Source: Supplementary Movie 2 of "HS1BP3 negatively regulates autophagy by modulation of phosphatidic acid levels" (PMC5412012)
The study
The authors use human cell lines and zebrafish to ask how the PX domain protein HS1BP3, the lipid phosphatidic acid and the enzyme that makes it, phospholipase D1 (PLD1), relate to autophagosome formation.

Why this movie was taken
To follow PLD1 live alongside an autophagosome marker and an endocytic cargo. HEK293A cells transiently express GFP-PLD1 (green) and mCherry-LC3B (red; LC3B marks autophagosomes). They were starved for 1 h in EBSS containing transferrin-Alexa Fluor 647 (grey), which is taken up and passes through recycling endosomes. Single confocal plane, 63x objective, one image every 5.8 s, 100 frames, played at 12 frames per second. Four panels: transferrin top left, LC3B top right, PLD1 bottom left, merge bottom right. The white arrows were added by the authors. No clock or scale bar is visible.

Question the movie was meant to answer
Where are the PLD1, LC3B and transferrin signals relative to one another in starved cells, and how do they behave over time?

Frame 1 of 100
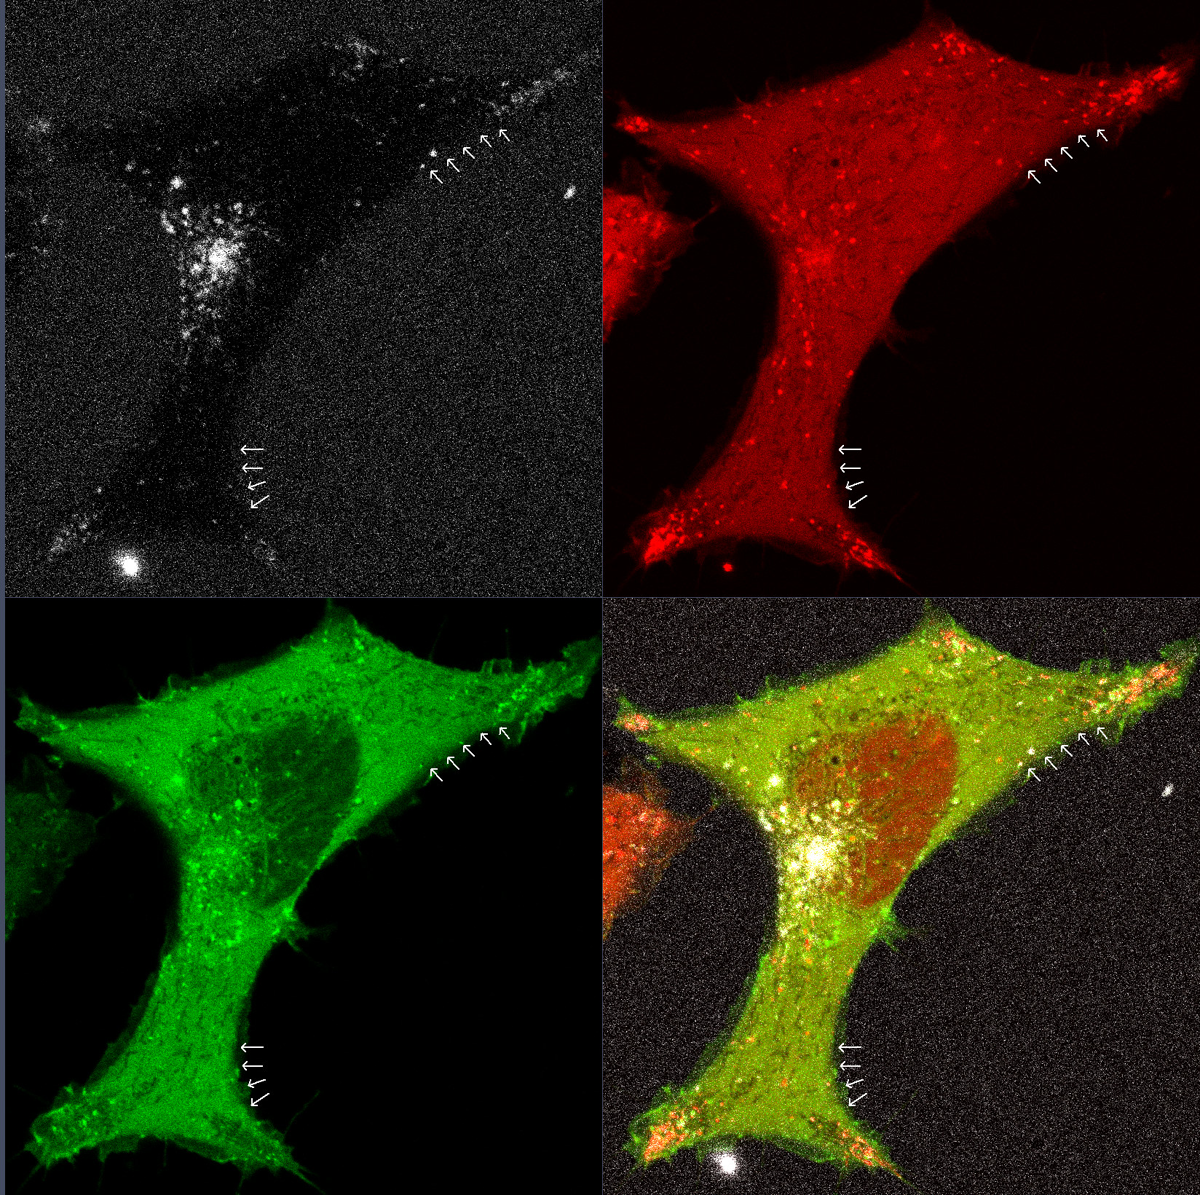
This starved HEK293A cell is recycling transferrin while carrying LC3B-positive structures, and the experiment asks whether PLD1 travels on the same membranes. Transferrin enters with its receptor, passes through early endosomes and returns to the surface directly or through a recycling compartment near the nucleus. Starvation normally promotes autophagosome formation, in which LC3 is coupled to lipid and moves from a soluble pool onto the growing membrane. PLD1 makes phosphatidic acid from phosphatidylcholine, a lipid that can alter membrane curvature and recruit proteins, so its location suggests where that lipid could be made, though GFP-PLD1 does not report enzyme activity.

After an hour of starvation, transferrin has reached a dense cluster beside the nucleus, probably the recycling compartment, with smaller carriers in the cell's tips. PLD1 is enriched in that cluster, on scattered puncta and along the ruffled, spiky cell edge, over a large cytoplasmic pool that is mostly excluded from the nucleus. LC3B is diffuse through cytoplasm and nucleus, but its puncta crowd the tips and line the narrow cell body. Some puncta appear to share signals, but one plane cannot separate shared membrane from close neighbours; joint movement would be stronger evidence. The authors' arrows mark two stretches of cell margin to follow.

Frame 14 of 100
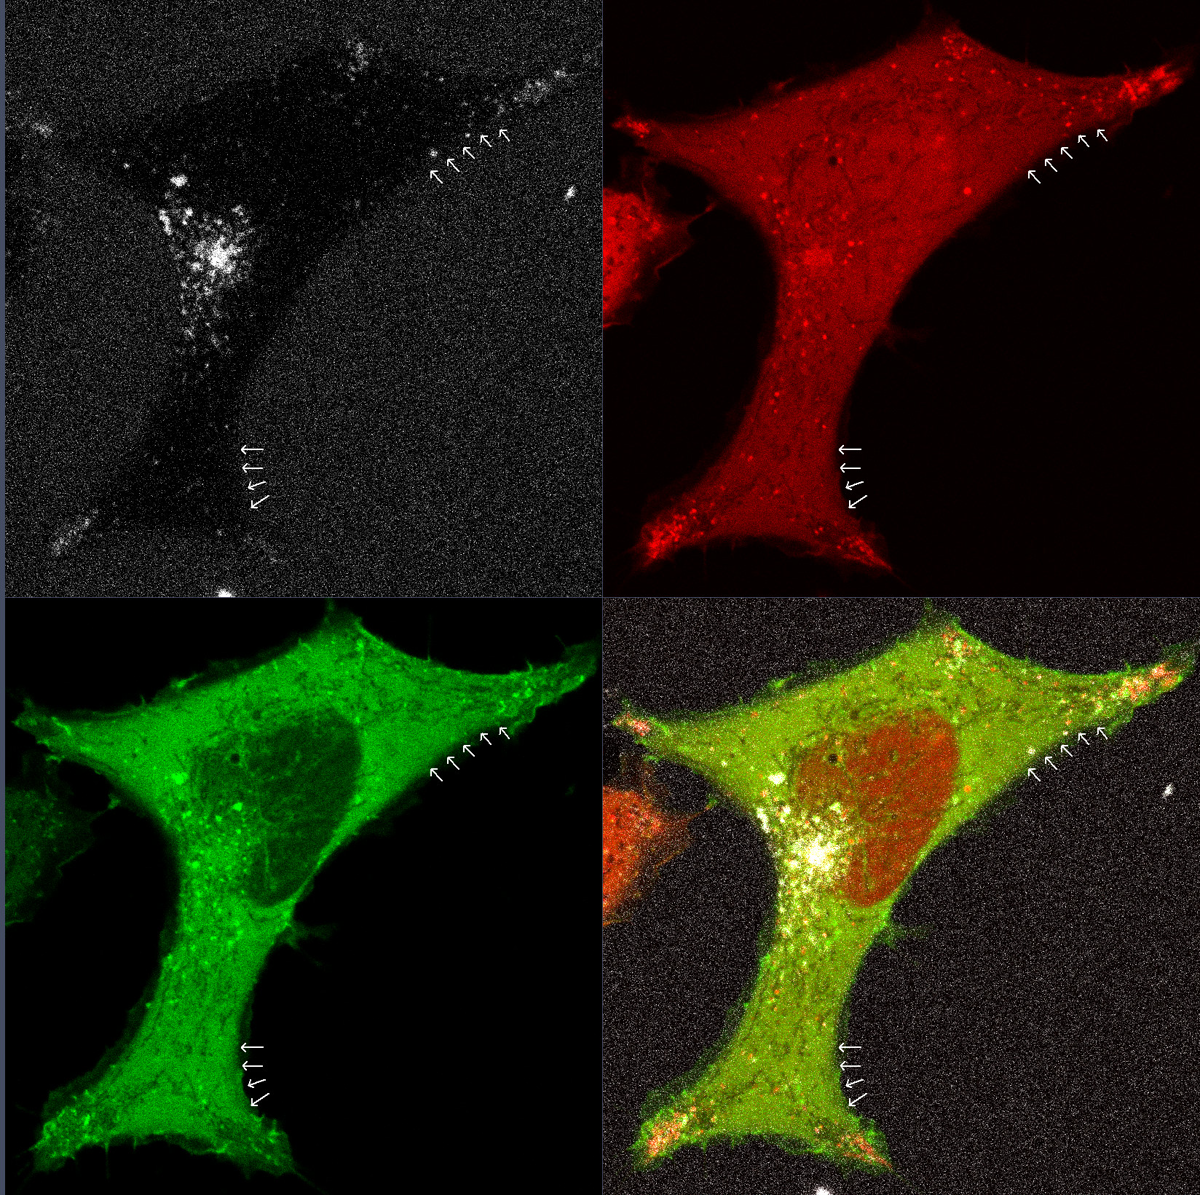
The cell sends a small carrier out along the margin marked by the upper arrows, and it bears transferrin and LC3B together. It separates from a larger transferrin spot at the innermost arrow about 45 s in, lingers for some 20 s, then jumps past the middle arrow. An LC3B punctum keeps its position through pause and jump, so one membrane or a tethered pair is likelier than chance crossing. A PLD1 spot lies just behind it during the pause. Pausing and jumping fit motor-driven transport, probably on microtubules, which are not labelled. The larger spot stays parked.

The recycling compartment meanwhile holds its place beside the nucleus. Large transferrin structures persist at its outer edge and PLD1 remains on the brightest, which makes a shared endosome more likely than overlap by chance. LC3B shows a faint patch over the core, but most of its puncta carry little transferrin.

PLD1-lined folds near the arrowed tip collapse and others form along the upper margin, with much less LC3B, so PLD1 there is probably on plasma membrane. Diffuse LC3B dims in the neighbouring cell too, so bleaching is likelier than consumption by autophagosomes.

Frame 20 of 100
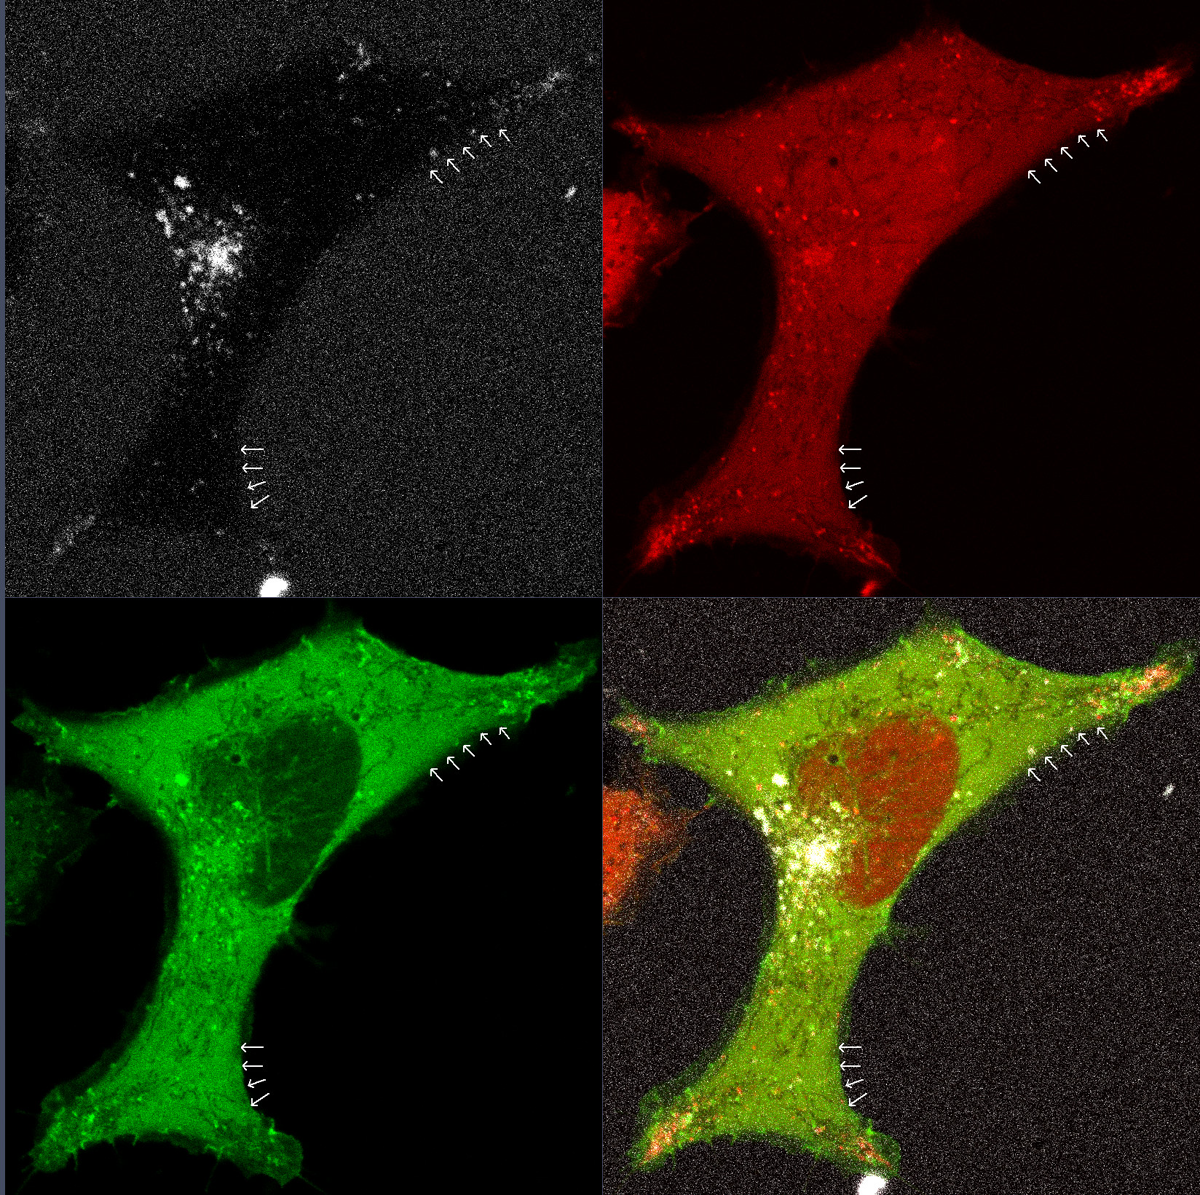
The cell keeps moving the transferrin and LC3B carrier outward along the upper arrows, now as a slow creep from just beyond the middle arrow toward the fourth. The two signals coincide at nearly every step and a PLD1 spot follows just behind, so this is a joint run of transferrin and LC3B with PLD1 on or against the same structure. The larger transferrin spot by the innermost arrow is not part of the run; it stays parked.

The tip beyond the lower arrows broadens from a ragged point into a rounded sheet, probably a lamella pushed out by actin, which is not labelled. PLD1 fills and outlines this sheet, whereas LC3B puncta stay in the thicker core behind it, again placing PLD1 partly at the plasma membrane, away from autophagosomes. The recycling compartment and the large PLD1-positive endosome at its edge barely shift.

The cell body looks darker than the bath in the transferrin channel, so labelled cargo remains outside and uptake can continue. The intense body beneath the new sheet drifted in from outside, so its signals are not colocalisation in the cell. Dark threads in the PLD1 cytoplasm are probably mitochondria excluding the soluble pool.

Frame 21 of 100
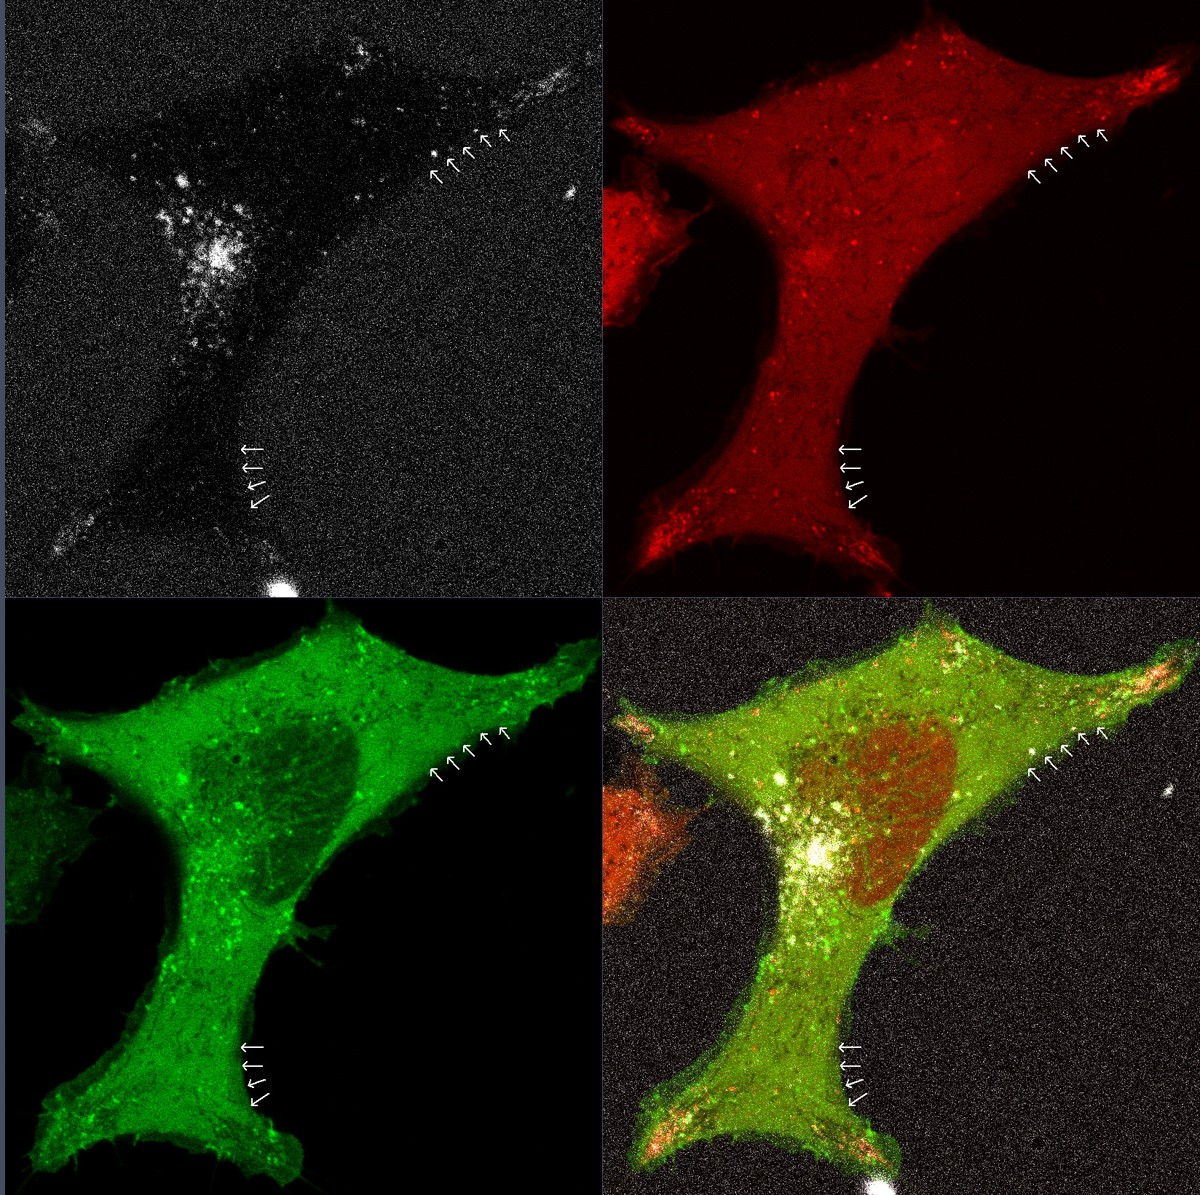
Little of what changes in these 5.8 s is likely to be biology. Thin PLD1-lined margins appear along several sides of the cell at once, the neighbour's ragged edge sharpens too, and more cytoplasmic strands cross the nuclear area. A slight shift of the focal plane toward the coverslip explains this better than every edge spreading together.

The lower view is still informative. PLD1 puncta stand out more below the recycling compartment and along the waist's outer margin, many with little transferrin or LC3B. They could be other endosomes or patches and folds of the basal plasma membrane, but they should not be read as newly recruited PLD1. The large endosome above the compartment still carries both PLD1 and transferrin, so that overlap survives the refocus.

The carrier on the upper arrows creeps a little further out, with transferrin and LC3B still together, so their pairing also survives the change of plane. The parked spot by the innermost arrow sharpens without moving and now shows a weak LC3B punctum at the same place. That signal is faint enough for some spillover from the bright transferrin to contribute.

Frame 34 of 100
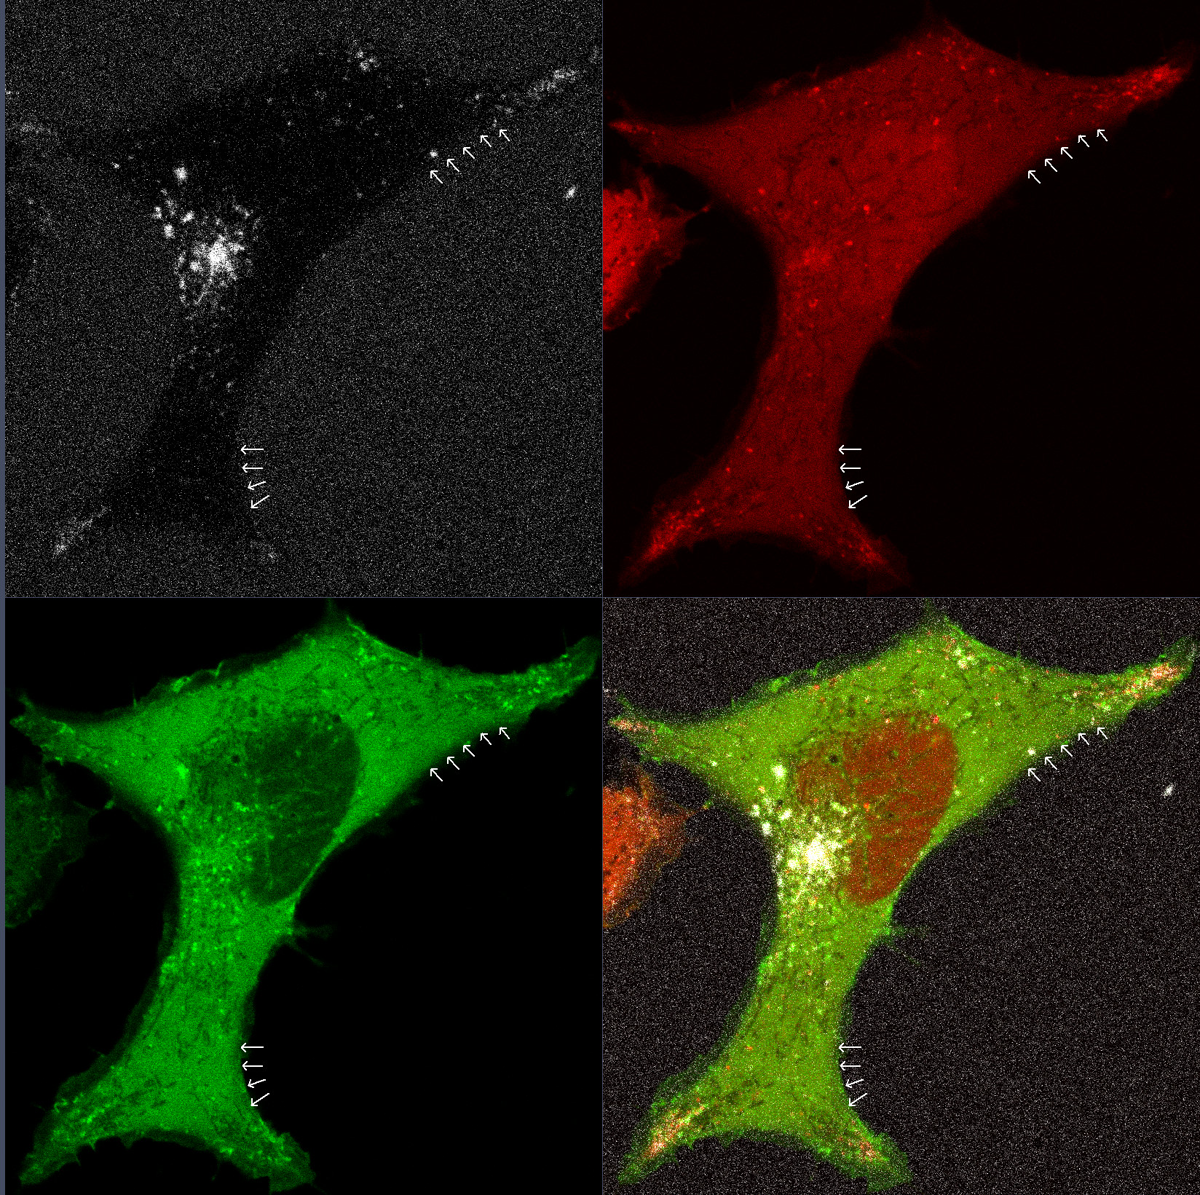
The cell delivers the transferrin and LC3B carrier to the outermost upper arrow over these 75 s, completing a slow run along the whole arrowed margin. LC3B weakens but is still found with the transferrin at most steps. A PLD1 spot trails close behind for the first half of the interval, then becomes hard to tell from the cytoplasmic pool. The larger spot at the innermost arrow is still parked.

The recycling compartment keeps its core beside the nucleus, but the transferrin around it now lies in short strands running out from the core, where separate spots were more prominent before. These are probably tubular recycling endosomes, although a small focus change could also bring them into view. PLD1 overlaps much of this area and stays on the large transferrin endosome at its edge. LC3B shows only its faint patch there, though a small ring in the waist below could be an autophagosome in cross-section.

The lower tip's rounded sheet narrows into a ragged point that reaches slightly further out, so its protrusion is being remodelled rather than widening steadily. The bright outside body has gone, yet weak transferrin remains near the LC3B puncta in that tip, and that signal is probably cellular.

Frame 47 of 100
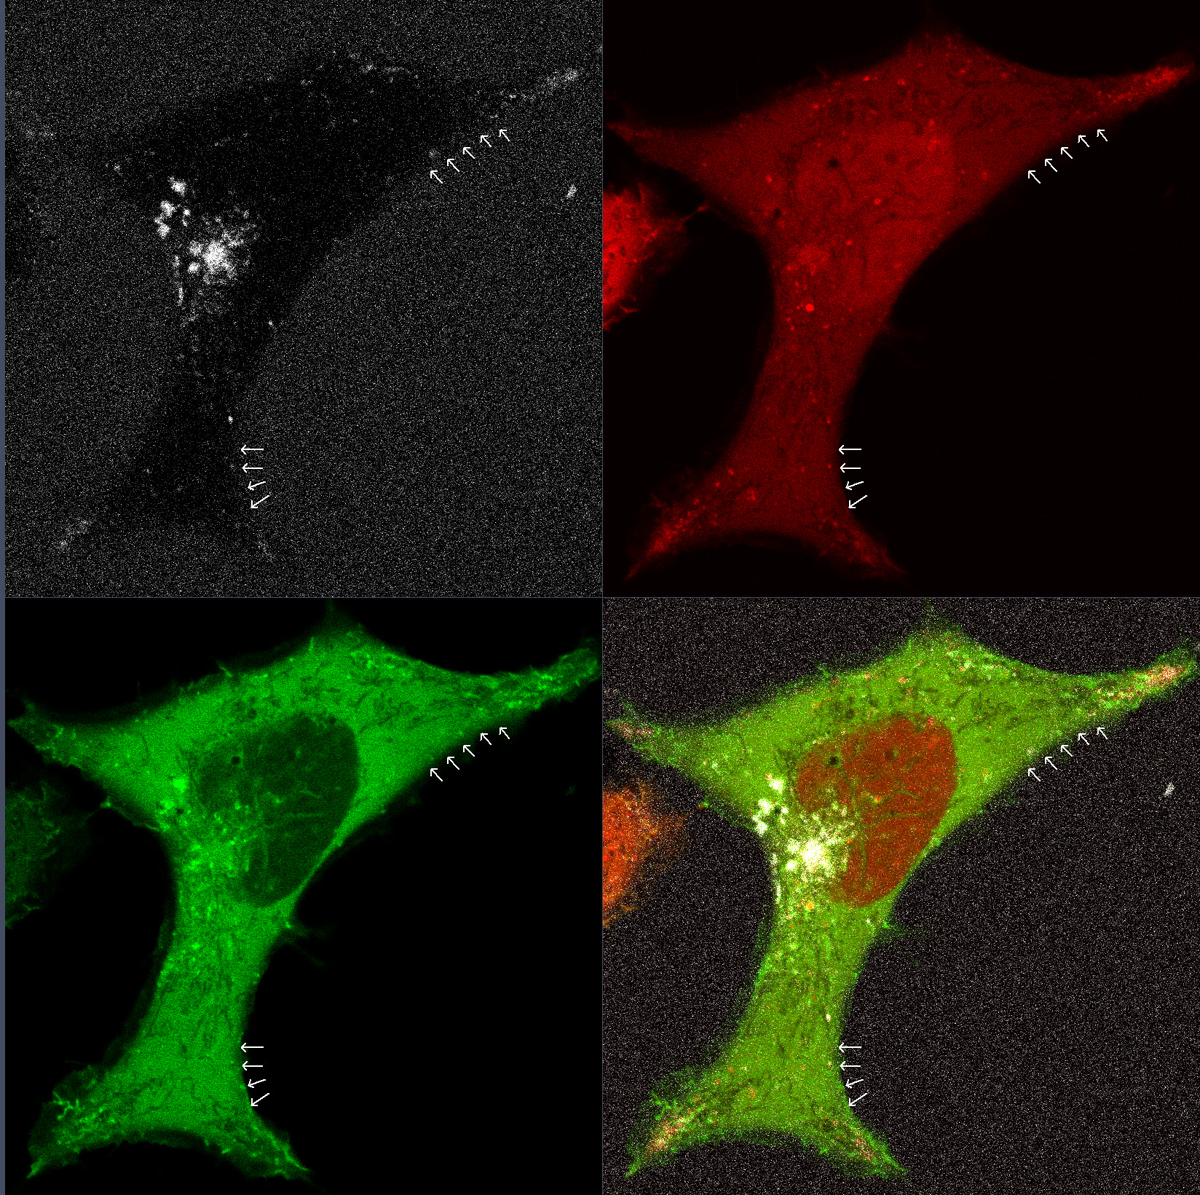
The cell now moves two transferrin-bearing structures near the lower arrows. A bright carrier comes down the waist in about 20 s, then shuttles up and down the same stretch; such reversals fit competing motors on a microtubule. LC3B often lies at its position or a short step away, without clear PLD1. A fainter transferrin spot with a stronger LC3B punctum creeps down the margin from about the first lower arrow to the second. Their positions coincide frame after frame, and PLD1 sits just behind. This repeats the arrangement seen on the upper arrows, in the opposite direction across the cell, so PLD1 at the trailing side is unlikely to be misalignment. The upper carrier enters the crowded tip beyond its last arrow and cannot be separated there.

The transferrin parked at the innermost upper arrow fades in place. A large LC3B body without obvious transferrin or PLD1 appears beside the nucleus on the far side from the hub and moves outward.

The recycling hub stays put while large endosomes at its edge cluster, PLD1 still on them. A slightly higher plane may contribute, since the nuclear outline sharpens. A bright LC3B body persists just below the hub, near the earlier ring, with little transferrin.

